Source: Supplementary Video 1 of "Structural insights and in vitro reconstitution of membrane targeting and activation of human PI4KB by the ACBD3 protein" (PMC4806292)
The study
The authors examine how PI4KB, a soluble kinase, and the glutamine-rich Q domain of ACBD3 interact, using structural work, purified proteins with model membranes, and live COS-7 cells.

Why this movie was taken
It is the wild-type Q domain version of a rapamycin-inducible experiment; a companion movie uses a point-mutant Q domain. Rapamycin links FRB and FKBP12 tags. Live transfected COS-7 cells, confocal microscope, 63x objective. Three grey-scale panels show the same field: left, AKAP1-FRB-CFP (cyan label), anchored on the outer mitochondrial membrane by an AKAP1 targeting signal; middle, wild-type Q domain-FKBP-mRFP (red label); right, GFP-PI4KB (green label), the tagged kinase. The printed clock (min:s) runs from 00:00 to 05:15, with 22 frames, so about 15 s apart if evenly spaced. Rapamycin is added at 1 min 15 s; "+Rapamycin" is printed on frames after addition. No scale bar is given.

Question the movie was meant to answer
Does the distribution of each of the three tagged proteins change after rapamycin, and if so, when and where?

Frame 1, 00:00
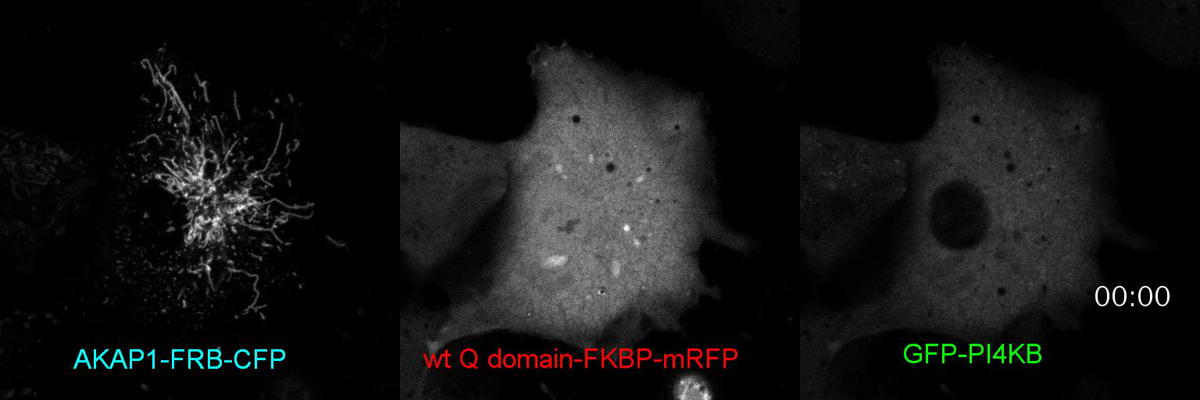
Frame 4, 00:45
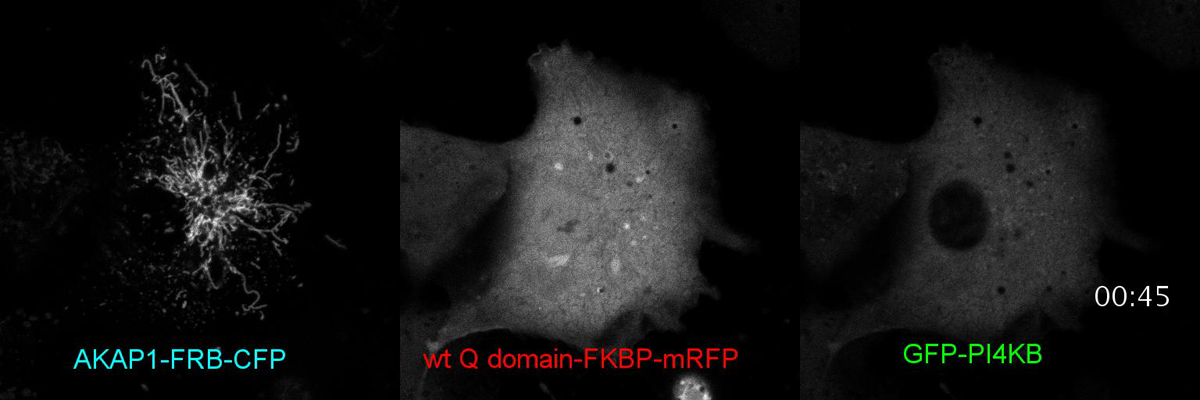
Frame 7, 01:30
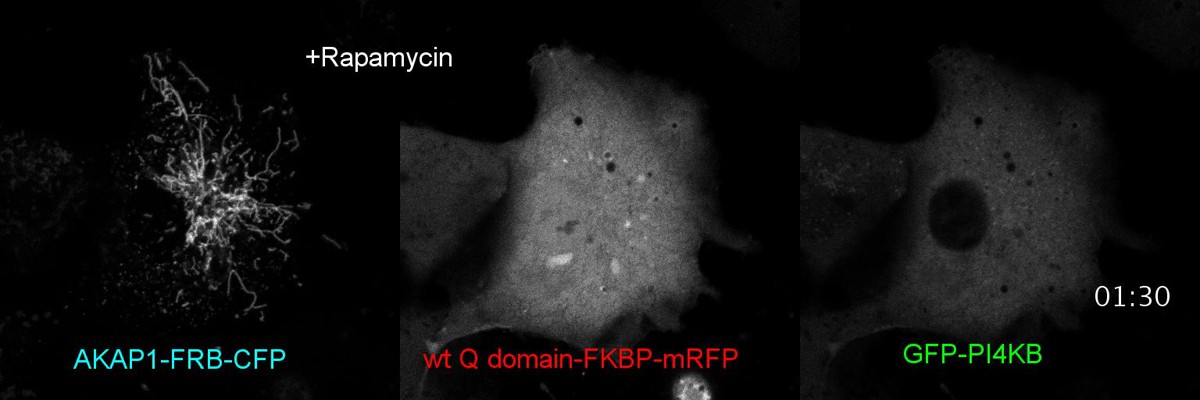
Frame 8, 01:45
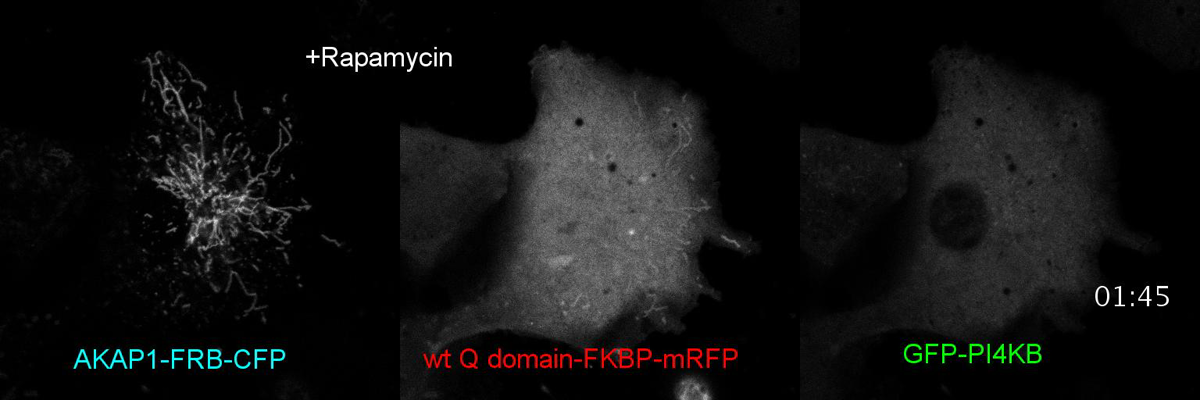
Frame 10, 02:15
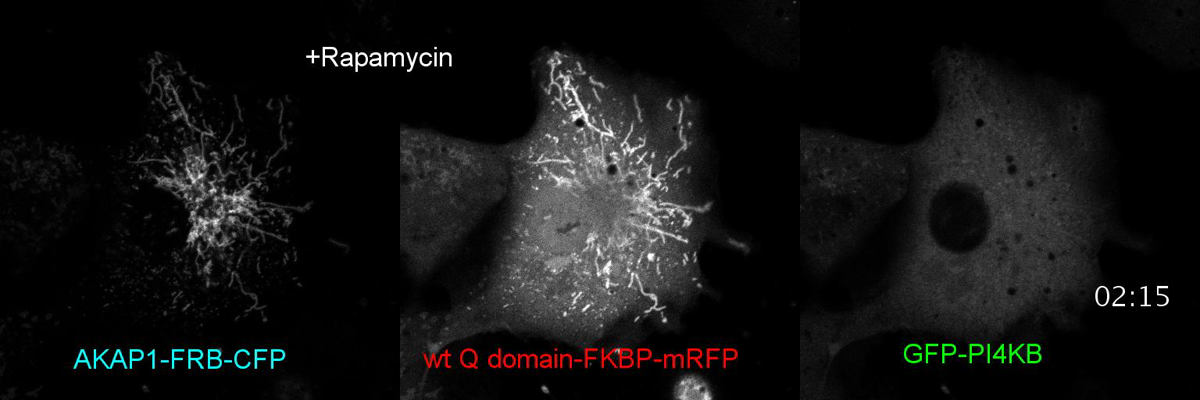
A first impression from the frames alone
Pre-existing Q-domain bodies fade as the soluble pool is pulled to mitochondria. Seen: several soft-edged bright bodies persist through the 75 s before the drug. The large oval beside the nucleus is weaker at 01:45, only a faint smear by 02:15, and hardly distinguishable by 02:30, over the same minute that the soluble Q domain drains. GFP-PI4KB shows no obvious matching bodies. Inference: they may be reversible assemblies of overexpressed, glutamine-rich Q domain that dissolve when the free concentration drops, which would be unexpected from the background. Alternatives are thicker cytosol-filled folds that dim with the soluble pool, or a lasting focus change after the drug.

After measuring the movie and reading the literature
Red protein drains from bodies that stay behind
After the drug pulls a red-tagged protein to mitochondria, blobs rich in that protein fade with the rest of the cell's supply, and in the one blob that could be followed clearly to the end, a dark hole in the green kinase picture shows that the blob itself was still there.

The missing controls come first. There is no movie of FKBP-mRFP without the Q domain, no rapamycin without FRB, no photobleaching and no z-stack, so what the bodies are and why the protein enters them is untested.

What is seen: before rapamycin, soft-edged bodies are bright in Q-domain-FKBP-mRFP. I followed four, two in each of two cells, and all four lose red contrast after the drug. The named oval under the nucleus goes from about 1.5 times its surroundings to 1.37 at 02:30 and to nothing from about 03:45. The first reader saw a real event, but dated it early; frame 8 is defocused and a small lasting focus shift is possible in that movie. One compact dot appears not to fade.

The H284A movie shows the same fading, later, as its recruitment is later. Kinase binding through H284 is therefore not required.

The kinase channel gives an independent view. Bright red spots are usually poor in GFP-PI4KB, which argues against thick folds of cytosol. In one of the four bodies (Video 2, body 1) the GFP hole stays throughout, 0.65 of surroundings early and 0.63 late, beyond 98.7% or more of random discs, while the red ratio falls from 1.48 to 1.14 or to about 1.0, depending on the reference. Oval B agrees, 0.86 to 0.75, but before the drug its hole is not clearly beyond chance. The named oval shows no measurable hole, so this test says nothing about it. The fourth body becomes ambiguous after frame 13.

So 'dissolve' is unsupported where it can best be tested. In both mutant-movie bodies the red ratio is steady across frames 10-13 while the cytosol drains; that is ordinary partitioning. Against this, the ratio falls early in the wild-type movie, and the red excess extrapolates to zero at a non-zero cytosolic level in both cells. A threshold, haze, a non-responsive remainder, or rapamycin acting directly on FKBP could each do that.

I favour an exchanging client leaving bodies that can outlast it (0.6). Fast exit making a sealed vesicle unlikely is inference.

The source paper prints these cells in Fig. 3E without comment on the bodies. Rapamycin-driven condensate dissolution and extraction of a component to mitochondria are known, and mRFP1 itself can promote phase separation. What remains new is a small case: four bodies, two overexpressing cells, one clear persistence.

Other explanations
1. Threshold dissolution of Q-domain assemblies (first reader): for, the intercepts and the falling ratio in Video 1; against, steady ratio in Video 2 while draining and the lasting GFP hole. Oval A itself remains open. 0.17. 
2. Rapamycin binding to FKBP directly lowers affinity for the body: cannot be separated. 0.12 as main cause. 
3. Focus change: for, frame 8 defocus and a lasting smaller nucleolus in Video 1; against, the Video 2 hole stays visible as red falls. 0.05 as main cause. 
4. Thick cytosol-filled folds: the steady Video 2 ratio fits, but lowered GFP does not. 0.03. 
5. Acid vesicles with quenched GFP: should not empty in a minute or two (inference); may fit the dot that persists. 0.03. 
6. FRET or bleed-through making the hole: it remains as mRFP falls; bleaching: ratio was steady through pre-drug decline. Rejected.

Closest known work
PMC7985322, DisCo (opened at passages), nearest: rapamycin recruits a ligand to a scaffold, the condensate dissolves and the scaffold rises in the dilute phase. Differs: here protein is taken to mitochondria and at least one body persists. 
PMC2845799, knocksideways (opened at passages): AP-1 is lost from coated vesicles to mitochondria while other components change little. Same extraction logic, different structure. 
PMC10825056 (opened at passages): mRFP1 tag promotes liquid, fast-exchanging huntingtin exon 1 phases in vitro; a tag effect is therefore possible. 
PMC12234719, PMC13232182 (abstracts in search only): engineered condensates that store and release cargo. 
PMC4806292 (source; passages): not reported. 
Left as new: only that this ACBD3 Q-domain fusion enters kinase-poor bodies and drains from them; the search for ACBD3 condensates showed no match.

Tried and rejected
Minimum-seeking tracking of GFP holes: random starts fall into droplet-like holes, and 7% of null runs were as low in both periods in each movie; replaced by fixed discs with random fixed discs. Video 2 body 2: automatic tracker left the cell, hand positions used. RFP-peak tracking in Video 2 was fixed at a wrong place after frame 11; hole position used instead. 'Red excess vanishes completely' was narrowed, because it leaves 14% with a mitochondria-poor reference. Small Video 1 bodies cannot be followed once mitochondria light up. Display background is clipped to zero, so partition values are approximate; droplet interiors of 3-6 in Video 2 suggest the residual cytosolic signal is not all haze.

